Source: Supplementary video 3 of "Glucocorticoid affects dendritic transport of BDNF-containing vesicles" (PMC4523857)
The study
The authors culture cortical neurons from newborn rats (postnatal day 1-2), make them express fluorescently tagged BDNF (a secreted growth factor that is packed into vesicles), and test whether dexamethasone (DEX), a synthetic glucocorticoid that activates the glucocorticoid receptor, affects how these vesicles behave in dendrites.

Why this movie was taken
It is the drug-treated example, a dendrite of a neuron given 1 µM DEX for 24 hours; a separate movie shows a control dendrite. Green is BDNF-GFP, and bright spots are read as BDNF-containing vesicles. It is a single-panel, widefield fluorescence live recording with a 40x oil objective, made about 18-24 h after transfection, in neurons about 11-12 days in culture. Image width is 24 µm. Imaging time is 105 s over 62 frames, so about 1.7 s per frame if evenly spaced. No clock or scale bar is visible in the frames supplied, and the text does not say which end is nearer the cell body.

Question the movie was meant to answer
After DEX treatment, which BDNF-GFP vesicles in the dendrite stay in place and which move, in which direction and how fast?

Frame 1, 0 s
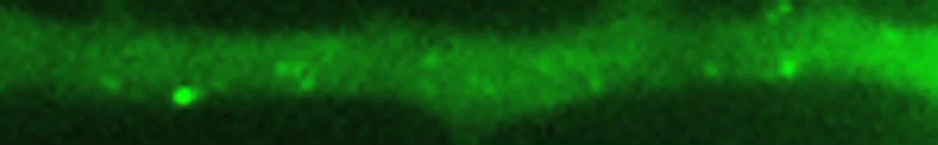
This cortical dendrite is holding BDNF-GFP in vesicles along its shaft, which is about 2 µm thick. From other work, neurons sort BDNF into dense-core vesicles at the trans-Golgi network, and kinesin and dynein then haul these along microtubules. Dendritic microtubules point both ways, so either motor can drive travel in either direction, and vesicles often pause, reverse or tether near the membrane until activity triggers release. DEX has had 24 hours to act through the glucocorticoid receptor, a transcription factor, long enough for altered gene expression to change motors, adaptors or tethers. The movie asks which vesicles stay, which move, and how fast.

At this moment the dendrite carries only a handful of distinct puncta. The brightest sits at the shaft margin and probably holds more BDNF-GFP, either in one well-loaded carrier or in several that widefield optics cannot separate. A fainter cluster lies about 3 µm away, and other puncta lie beyond the shaft's swelling, including a bright one near the more fluorescent end. The haze between them may combine out-of-focus vesicles, BDNF-GFP in the ER and autofluorescence. The swelling tapers outward, possibly into a branch or protrusion. One frame cannot show which vesicles are anchored, and without a control it cannot show a DEX effect.

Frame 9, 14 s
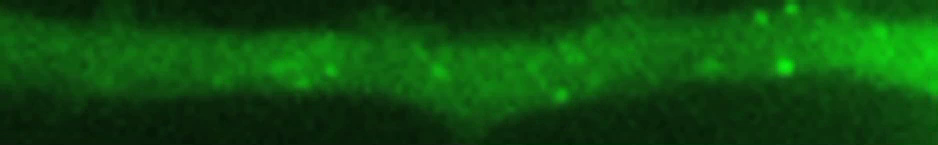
The dendrite's most heavily loaded BDNF carrier switches from near-standstill to fast transport. It barely shifts along the margin by about 2 s, is stretched along the shaft at 3 s, and by 5 s is an elongated pair of puncta roughly 3 µm toward the less fluorescent end; by 7 s neither is visible. That implies about 0.9 µm/s, which fits microtubule-motor hauling rather than diffusion. Its total signal at 5 s is close to that at 0 s, so it looks dimmer because it is spread out, by motion during exposure or by two carriers pulling apart, and not because BDNF was released. It probably left the field.

Other vesicles behave differently. The bright punctum near the more fluorescent end holds its place throughout, as expected if tethered or paused, while one member of the cluster fades after 9 s and its neighbour persists. At the margin beyond the swelling, a faint punctum brightens abruptly at 12 s and stays, while a dimmer vesicle about 0.9 µm farther on holds its own place. A bright spot seen about 1.4 µm away at 9–10 s is gone by then and may have been delivered to that site. Without a known cell-body direction, the fast run cannot be called anterograde or retrograde.

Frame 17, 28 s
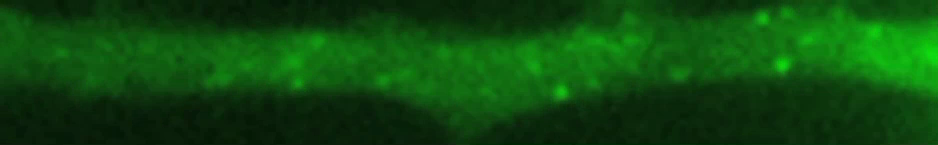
The dendrite's BDNF vesicles now sort into anchored, creeping and fast-passing carriers. The bright punctum near the more fluorescent end stays put, and so does the one that lit up at the margin beyond the swelling, with its dimmer neighbour still in place about 0.8 µm away. They are probably tethered to cortical actin or paused on microtubules; in other dendrites, lysosomes stall at actin patches in the shaft (PMC6669925).

Two vesicles creep in opposite directions. One covers about 0.8 µm toward the less fluorescent end at roughly 0.06 µm/s. Another, if the same dim punctum throughout, covers about 1.3 µm toward the brighter end, mostly after 21 s. Of two vesicles at the margin near the brighter end, one strays toward the less fluorescent end until 22 s and then returns about 0.5 µm by 28 s, while its partner holds. Such slow averages and reversals suggest brief motor runs broken by pauses, or opposing motors in contest.

A further vesicle sits about 0.5 µm from the anchored bright punctum at 19 and 21 s, and is gone by 22 s. The anchored one keeps its signal, so a passing carrier that paused is likelier than a split. A bright punctum near the swelling, seen only at 26 s, may be a fast carrier or one crossing the focal plane.

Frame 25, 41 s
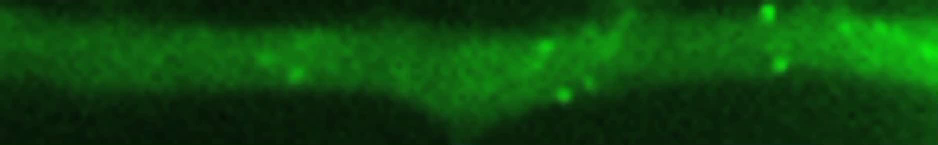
The dendrite's BDNF vesicles keep their mixed behaviour, and one slow carrier speeds up. A dim vesicle, probably the one creeping earlier toward the less fluorescent end, covers about 1.3 µm the same way between 28 and 34 s. That is roughly 0.2 µm/s, faster than its earlier average, as if one motor team were winning for longer. It pauses until 36 s and cannot be identified by 40 s.

A brighter vesicle near the swelling, clear from 29 s, shuttles instead: it shifts about 0.5 µm toward the brighter end at 33–34 s, then drifts back by 40 s. Opposing motors or a loose tether could explain this.

At the margin near the brighter end, two puncta about 0.6 µm apart close in by 34 s and appear as one brighter spot by 40 s. They may simply overlap below the resolution limit, so fusion cannot be inferred. The two anchored puncta stay fixed, as does one toward the less fluorescent end, so local tethering persists beside ongoing transport.

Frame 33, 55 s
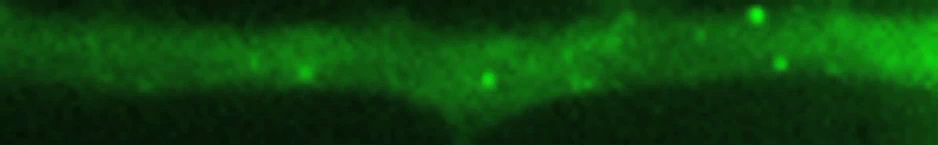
The dendrite's BDNF vesicles switch between holding and moving, so tethering here looks looser than I suggested earlier. The anchored vesicle near the more fluorescent end stays fixed, but the overlapping marginal pair beside it shifts about 0.3 µm toward the less fluorescent end between 48 and 53 s and becomes elongated on the way, perhaps because one member made a brief run. The vesicle that had shuttled near the swelling leaves its place after 41 s. A bright doublet about 1 µm farther toward the brighter end at 45 s, then a slanting streak closer to the swelling at 46 s, suggest fast traffic there, with uncertain identities.

The margin vesicle beside the swelling slides about 0.3 µm toward the brighter end from 46 s and loses more than half its signal by 53 s, while the anchored vesicle stays bright. Local defocus or release could explain this, and no burst of signal favours release. The pair toward the less fluorescent end drifts apart from about 0.8 to 1.3 µm, confirming they are separate carriers.

A bright vesicle is in the swelling at 53 s and unmoved at 55 s. A fast run probably delivered it: a dimmer spot about 4 µm away at 50 s and a faint smear in between at 52 s would fit one carrier at about 1.1 µm/s, though identity is uncertain.

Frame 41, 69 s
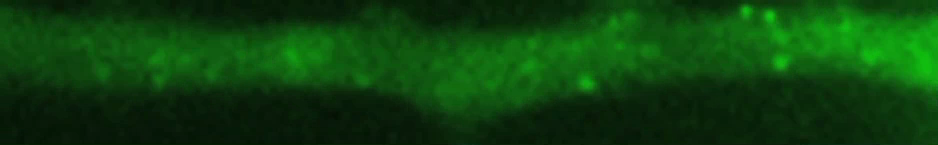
The dendrite's BDNF vesicles keep alternating pauses with runs. The bright vesicle in the swelling holds until 57 s and is gone by 59 s, probably departing on a fast run, though defocus is possible. Meanwhile another carrier enters from the less fluorescent end as a streak at 57 s and is over 1 µm farther in by 59 s. It slips back about 0.5 µm by 62 s, pauses until 64 s, then covers about 1.2 µm toward the brighter end by 67 s, at roughly 0.4 µm/s on average, and is lost by 69 s. A run, a reversal, a pause and a second run by what is probably one vesicle fit opposing motors taking turns.

One of the two vesicles that had drifted apart also departs: still until 64 s, it covers about 1.3 µm toward the brighter end by 69 s, at roughly 0.25 µm/s.

The bright spot at the margin near the brighter end resolves again into two puncta, about 0.6 µm apart by 69 s. The margin vesicle beside the swelling lies next to its dimmer neighbour at 55–59 s, and by 60 s a single brighter spot replaces them. The two probably now overlap below the resolution limit, so the brightening does not tell whether defocus or release caused the earlier dimming. The anchored vesicle near the brighter end stays fixed, so stable tethering persists.

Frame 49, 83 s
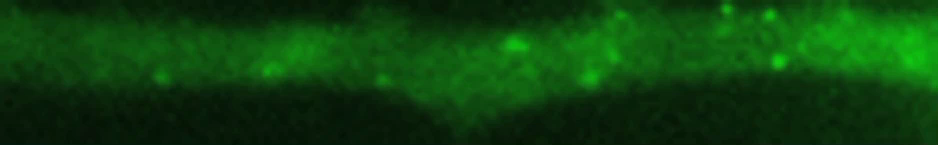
The dendrite now shows its clearest long-range BDNF transport. A carrier enters from the less fluorescent end at 72 s and is a streak about 2 µm in at 74 s; at 77 s a streak about 2 µm long crosses the shaft some 5 µm farther along. By 81 s the signal is in the swelling, and at 83 s it is a compact bright punctum about 1.4 µm beyond. If this is one carrier, it covers nearly 13 µm toward the brighter end at roughly 1.2 µm/s. That is well above the mean of about 0.5 µm/s reported for moving BDNF-GFP in cortical dendrites (PMC1180452), and fits sustained motor hauling. The streaks fit motion during exposure, and the shorter last step, about 0.8 µm/s, suggests it has slowed. At 76 s only a faint smear lies between, so the early link is probable only.

A separate vesicle travels about 0.9 µm the same way along the margin from 72 to 76 s, then stays put as the streak passes, so neighbouring cargoes are engaged independently. The vesicle that left its partner earlier settles just before the swelling.

In the marginal pair, one vesicle hops about 0.5 µm toward the less fluorescent end between 77 and 81 s while its partner stays fixed, confirming two carriers. The vesicle beside the swelling and the anchored one near the brighter end hold.

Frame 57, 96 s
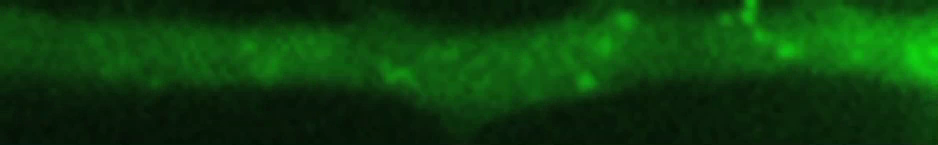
The dendrite continues its long-range BDNF delivery: the carrier that had reached just beyond the swelling runs on toward the more fluorescent end. It covers about 7 µm from 83 to 91 s, averaging roughly 0.8 µm/s, with the longest streak at 90 s as it passes the marginal pair. It is compact beside the anchored vesicle at 91 s, about 0.9 µm farther on at 93 s, and probably the bright spot about 2.4 µm beyond the encounter at 95 s. One sustained direction fits a dominant motor team.

One vesicle of the marginal pair reverses, moving about 0.6 µm toward the brighter end by 88 s, and its partner, fixed until now, creeps about 0.5 µm toward the less fluorescent end by 96 s. The long-anchored vesicle shifts about 0.3 µm inward in two steps: by 88 s, while the carrier was still about 2 µm or more away, and at 93–95 s, after it had passed. Its tether may have been giving way already. The margin vesicle beside the swelling holds.

Toward the less fluorescent end, another vesicle creeps about 1.4 µm away from the brighter end between 84 and 93 s, at roughly 0.16 µm/s. The vesicle that had arrived at the nearby margin loses most of its signal within about 3 s after 88 s, too abruptly for bleaching, so defocus or release is likelier.

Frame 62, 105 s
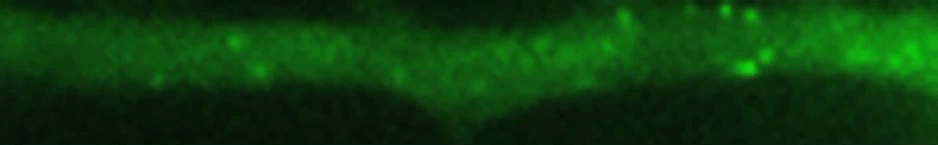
The dendrite now shows sustained BDNF transport in the direction opposite to the last long run. A bright carrier near the more fluorescent end at 98 s travels about 4 µm toward the less fluorescent end by 105 s, averaging roughly 0.6 µm/s. It meets the long-anchored vesicle at 103 s and has probably passed it by 105 s. It may be the earlier carrier after reversing, or a different one. Two-way traffic fits mixed-polarity microtubules or a motor switch.

The long-anchored vesicle creeps about 0.5 µm the same way, beginning before the encounter, so its tether had probably loosened already. The marginal pair separates to about 0.65 µm as one member creeps and its partner stays fixed.

The margin vesicle beside the swelling, in place until 96 s, loses about half its signal by 100 s and leaves only a dim remnant, probably its weaker neighbour. A vesicle on the opposite margin stays bright, so the shaft did not simply leave focus. A new punctum about 1.6 µm away at 98 s could be the departed vesicle, though defocus or release remains possible. Toward the less fluorescent end, signal returns by 100 s close to where a vesicle had abruptly dimmed, which favours defocus for that dimming.

The recording ends with tethered, creeping and fast cargo coexisting; without known polarity, and from this dendrite alone, no DEX effect can be assigned.

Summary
Neurons pack BDNF into vesicles that microtubule motors haul along dendrites, with pauses and tethering that can hold cargo locally. In this DEX-treated dendrite, BDNF-GFP vesicles showed all of these behaviours. The brightest carrier, almost still at 0 s, was running at about 0.9 µm/s by 5 s and was gone by 7 s, its signal spread but not lost on the way. From 14 to 41 s, anchored vesicles coexisted with creeping ones (0.06–0.2 µm/s, in both directions) and one that shuttled. A bright vesicle, probably delivered by a fast run, paused in the swelling at 53–57 s and was gone by 59 s, while another entered from the less fluorescent end, slipped back, paused and ran on. The clearest long run, probably by one carrier, crossed nearly the whole 24 µm field from 72 to 95 s toward the more fluorescent end at about 1 µm/s on average. From 98 to 105 s a carrier travelled the opposite way at about 0.6 µm/s. The long-anchored vesicle near the brighter end held until about 86 s, then shifted and crept. Brightness changes never clearly indicated release, since defocus, overlap and departure remain possible.

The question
The movie answers this partly. The vesicle near the more fluorescent end stayed within about 0.3 µm from 0 to 86 s, then shifted about 0.3 µm inward and crept about 0.5 µm by 105 s. The margin vesicle beside the swelling was fixed from 12 to 46 s, slid about 0.6 µm by 70 s, held until 96 s and then largely disappeared. One member of the marginal pair held from about 60 to 83 s, then crept about 0.5 µm. Fast or moderately fast carriers ran toward the less fluorescent end (2–7 s, 98–105 s) and toward the brighter end (57–59 s, 64–67 s, 72–95 s) at roughly 0.4–1.2 µm/s; creepers managed 0.06–0.25 µm/s. Several identities are uncertain because vesicles overlap, defocus or move far between frames. Without the cell body's position, no run can be called anterograde or retrograde. Untreated cortical dendrites are already known to hold most BDNF-GFP puncta in place while the rest move both ways at about 0.5 µm/s (PMC1180452), and the study's control dendrite also shows anchored, creeping and running vesicles. The mixture is therefore no mark of DEX, and one dendrite cannot show what DEX changed.

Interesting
First, the long-anchored vesicle began to give way around a fast carrier's passage, but its first small step, by 88 s, came while the carrier was still about 2 µm or more away, and the next after it had passed. Its neighbour in the marginal pair also crept after 83 s. A shared local loosening, perhaps of actin or of motor activity, may explain this better than contact, though coincidence is possible. I am confident of the movement, not of the cause. Two-colour tracking of many encounters, compared with randomised times, would test it.

Second, long runs passed most holding vesicles without sweeping them along, and fast traffic went both ways. This suggests that each vesicle's motors are controlled separately, probably on mixed-polarity microtubules. I am fairly sure of the pattern. Imaging EB3 comets for microtubule polarity, and inhibiting kinesin or dynein, would test the mechanism.

Third, several holding vesicles sat at the shaft margin, including the first bright one before it left and the one beside the swelling, which lit up at 12 s and faded after 96 s. The margin may offer reversible docking sites near the membrane, possibly actin-based. Confidence is low, because widefield images cannot show membrane contact. TIRF imaging, actin disruption and a pH-sensitive BDNF reporter would test docking and release.

